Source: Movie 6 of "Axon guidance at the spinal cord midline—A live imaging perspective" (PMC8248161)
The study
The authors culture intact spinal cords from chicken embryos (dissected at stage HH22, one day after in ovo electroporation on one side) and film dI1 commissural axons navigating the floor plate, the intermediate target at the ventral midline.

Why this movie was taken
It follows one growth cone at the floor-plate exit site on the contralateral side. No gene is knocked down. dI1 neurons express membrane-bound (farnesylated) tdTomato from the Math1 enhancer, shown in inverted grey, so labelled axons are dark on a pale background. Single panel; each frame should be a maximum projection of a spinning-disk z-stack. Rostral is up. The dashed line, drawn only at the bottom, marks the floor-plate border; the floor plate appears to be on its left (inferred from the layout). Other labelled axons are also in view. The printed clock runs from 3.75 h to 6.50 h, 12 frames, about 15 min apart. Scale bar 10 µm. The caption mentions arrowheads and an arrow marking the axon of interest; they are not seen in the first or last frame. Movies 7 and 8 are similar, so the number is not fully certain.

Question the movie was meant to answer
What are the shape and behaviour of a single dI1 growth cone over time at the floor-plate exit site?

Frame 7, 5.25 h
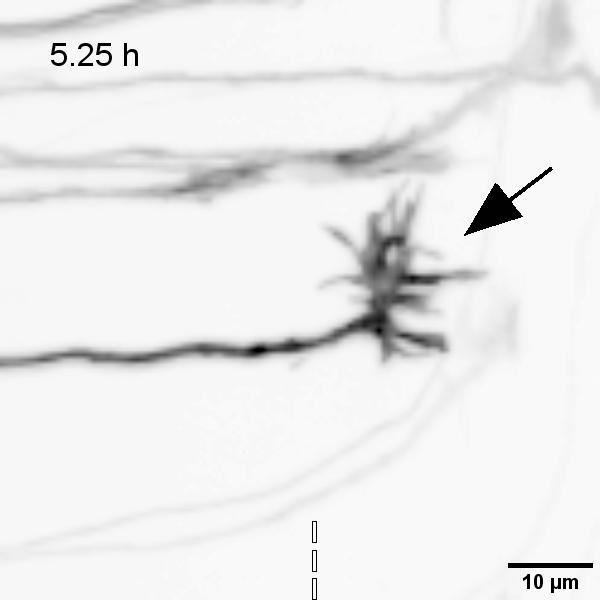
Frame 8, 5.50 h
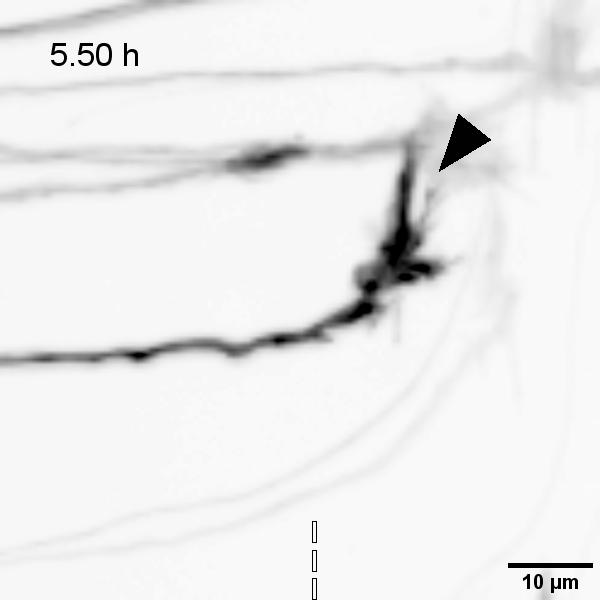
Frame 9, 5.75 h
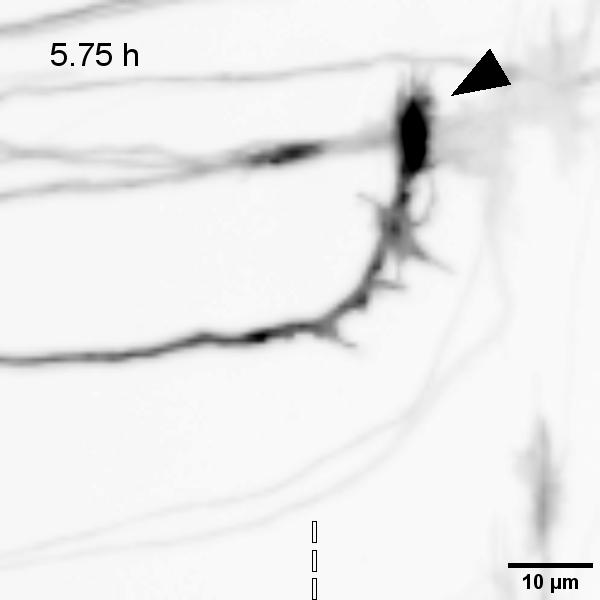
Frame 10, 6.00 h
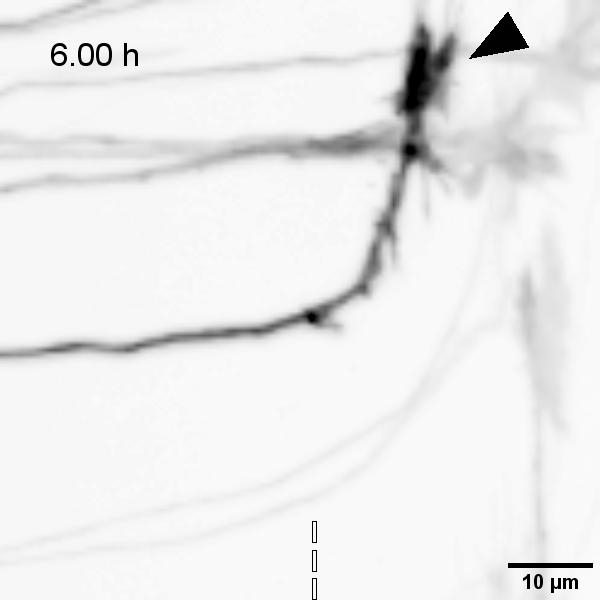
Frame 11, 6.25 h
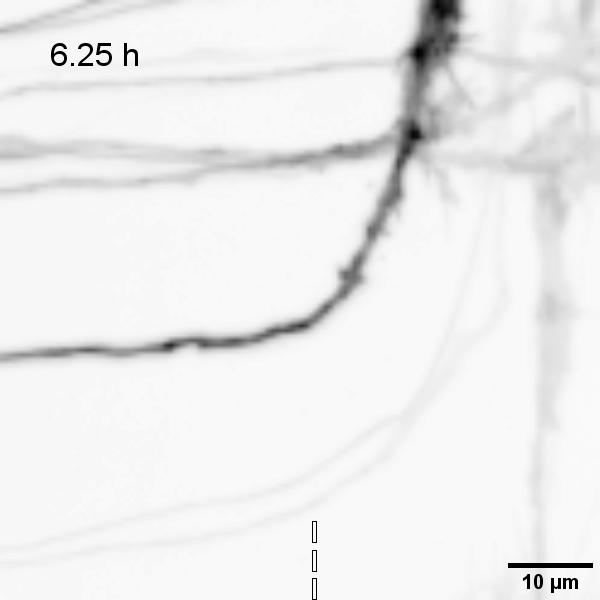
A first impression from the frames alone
The former exploration site stays a protrusive hot spot and later puts out a thick caudal fork. Seen: the cone spread into many arms here at 5.25 h, and a star-shaped swelling remained at 5.75 h after the dense body moved on. The swelling shrank to spikes at 6.00 and 6.25 h, then a thick forked caudal protrusion appeared at 6.50 h within a few micrometres of the same stretch. The notes treated these as separate leftovers, and simple withdrawal does not predict regrowth after shrinkage. Known: in cortical neurons, pausing growth cones leave active shaft regions from which interstitial branches later arise. Inference: the exit decision point may be marked as a future branch site, with the caudal arm a tentative counterpart to the rostral turn. It is one axon, and the fork is in one final frame.

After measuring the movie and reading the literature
Late side-spike on a freshly turned axon
After one spinal cord axon turned out of the midline, a short backward-pointing spike appeared on its new shaft in the last frame; similar spikes on three other axons in the same study vanished within about half an hour and left no visible branch, so nothing here shows that the turning point is marked as a future branch site.

A dI1 axon leaving the floor plate spreads its growth cone widely, then turns rostrally. The first reader noticed that after the cone moved on, the new shaft kept a star-shaped swelling, lost it, and in the last frame showed a caudal fork, and suggested that the exit decision point is marked as a future branch site. The direct test, following this fork after 6.50 h, cannot be run: the movie ends and no longer recording of this axon was found.

The sequence is real in this one axon. In a fixed window, off-shaft area was 15.3 µm² at 5.75 h, 1.5 and 0.6 at the next two frames, then 8.5 at 6.50 h. The fork is about 7 µm long, points caudally and fades steadily to its tip. It is continuous with the marked shaft, but follower axons crossing about 6 µm rostrally also hang caudal filaments and are bright enough that a projection cannot wholly exclude them.

The hot-spot claim is weaker. The cone had spread over about 21 µm, so nearly all the visible new shaft counts as near it. Other spikes occur along this shaft, while the older segment nearby is smooth. The star, the 6.00 h spur and the fork lie at about 16-19, 14-16 and 20 µm along a shaft that itself shifts sideways.

The most useful comparison is with axons followed for longer: caudal spurs vanished without a visible branch in 3 of 3. Movie 2's upper axon had a striking fork at 5.75-6.00 h, almost gone at 6.25 h and absent to 7.75 h. The dark axon there lost its thick fork between 5.50 and 5.75 h (by eye). Movie 7's axon lost its spur within 15 min, and sampled frames of Movie 4, its parent recording, show no branch to 8.25 h.

Some evidence goes the other way. Regrowth after a 30 min lull was not matched in the one comparably measured axon; Movie 2's upper spur lengthened while its area fell; and Movie 2's dark axon has a small late nub. So renewed protrusion, not only withdrawal, happens here.

In the passages and Figures 3, 9 and 10 read, the paper reports filopodia before the turn and splitting at exit, but no later shaft protrusions. In zebrafish motor axons about 91% of shaft protrusions last under 30 min. Contralateral dI1 axons project rostrally. I conclude that this is most likely ordinary protrusive turnover on new shaft (about 75%; the fate and cause of this fork are untested). The branch-site reading is not supported.

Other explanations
1. The exit decision point is a protected hot spot and future branch site (first reader): about 7%. For: late regrowth within a few µm of the star. Against: imprecise co-location, activity elsewhere on the new shaft, no lasting branch in 0 of 4 other axons, no frames after 6.50 h.
2. The fork is, or includes, a process of another axon: about 12%. For: caudal filopodia of follower cones cross this shaft at y about 140-155 and hang caudally at 6.00-6.25 h, and the crossing fascicle is bright enough (71-147 grey levels) that brightness does not exclude it. Against: the fork is continuous with the marked shaft about 6 µm below the crossing, and the faint filaments lie further right. A maximum projection cannot settle depth.
3. A filopodium dragged or left attached as the shaft shifted: about 5%. For: the shaft moved about 10 px left and then part-way back at 6.00-6.50 h. Against: no such long filament at that base at 6.25 h.
4. Noise, saturation or display artefact: under 2%; the fork is unsaturated and about 14 times the 6.25 h area.

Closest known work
Nearest opened: PMC3549987, zebrafish motor axons in vivo; shaft protrusions up to 15 µm are transient, about 91% lasting under 30 min in wild-type siblings, before stable branching. Same: short-lived shaft protrusions during pathfinding. Differs: cell type, no floor-plate exit. Left as new: only that chick dI1 shafts do this just after the floor-plate turn, and one instance of re-protrusion after a 30 min lull.
PMC8248161 (source; opened in passages): same axon type and site; caudal filopodia and transient splitting before the turn, no shaft protrusions after it in the passages read.
PMC2278142 (opened): zebrafish nucMLF axons typically do not branch while pathfinding; collaterals come much later. Different neuron.
PMC2704203 (opened): contralateral dI1 axons project rostrally, in the ILC pattern rather than the bifurcating one; argues against a regular caudal arm at exit.
Szebenyi et al. 1998 J Neurosci: seen only as a cited title in PMC5645936 (opened), 'Interstitial branches develop from active regions of the axon demarcated by the primary growth cone during pausing behaviors'. This is the idea the first reader applied and, if it held here, it would not be new as a principle; the paper itself was not opened.
PMC4559444 (not opened; abstract): branches start as small transient filopodia.

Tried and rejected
Tried to find the same axon beyond 6.50 h in Movies 2, 4 and 9. Movie 4 is the parent of Movie 7, not of this movie; Movie 2 has a similar dark axon but different timing and neighbours; no match was recognised in the eight Movie 9 frames viewed. Tried to identify the fork as another axon by brightness: not decisive. Movie 7 spur values from 4.75 h on were discarded because a second axon's cone entered the window. Movie 7 was scored at 30% of shaft intensity, the others at 40%, so areas are compared within, not between, movies. Comparison axons were chosen by eye for visible follow-up, not at random. Flank peaks near the fascicle crossing, and the faint cone at the top of frame 12, were not counted as protrusions of the marked axon. The late nub on Movie 2's dark axon (frames 32-33) is too small to interpret. Folders of other decoded movies that I had not opened were left unused.

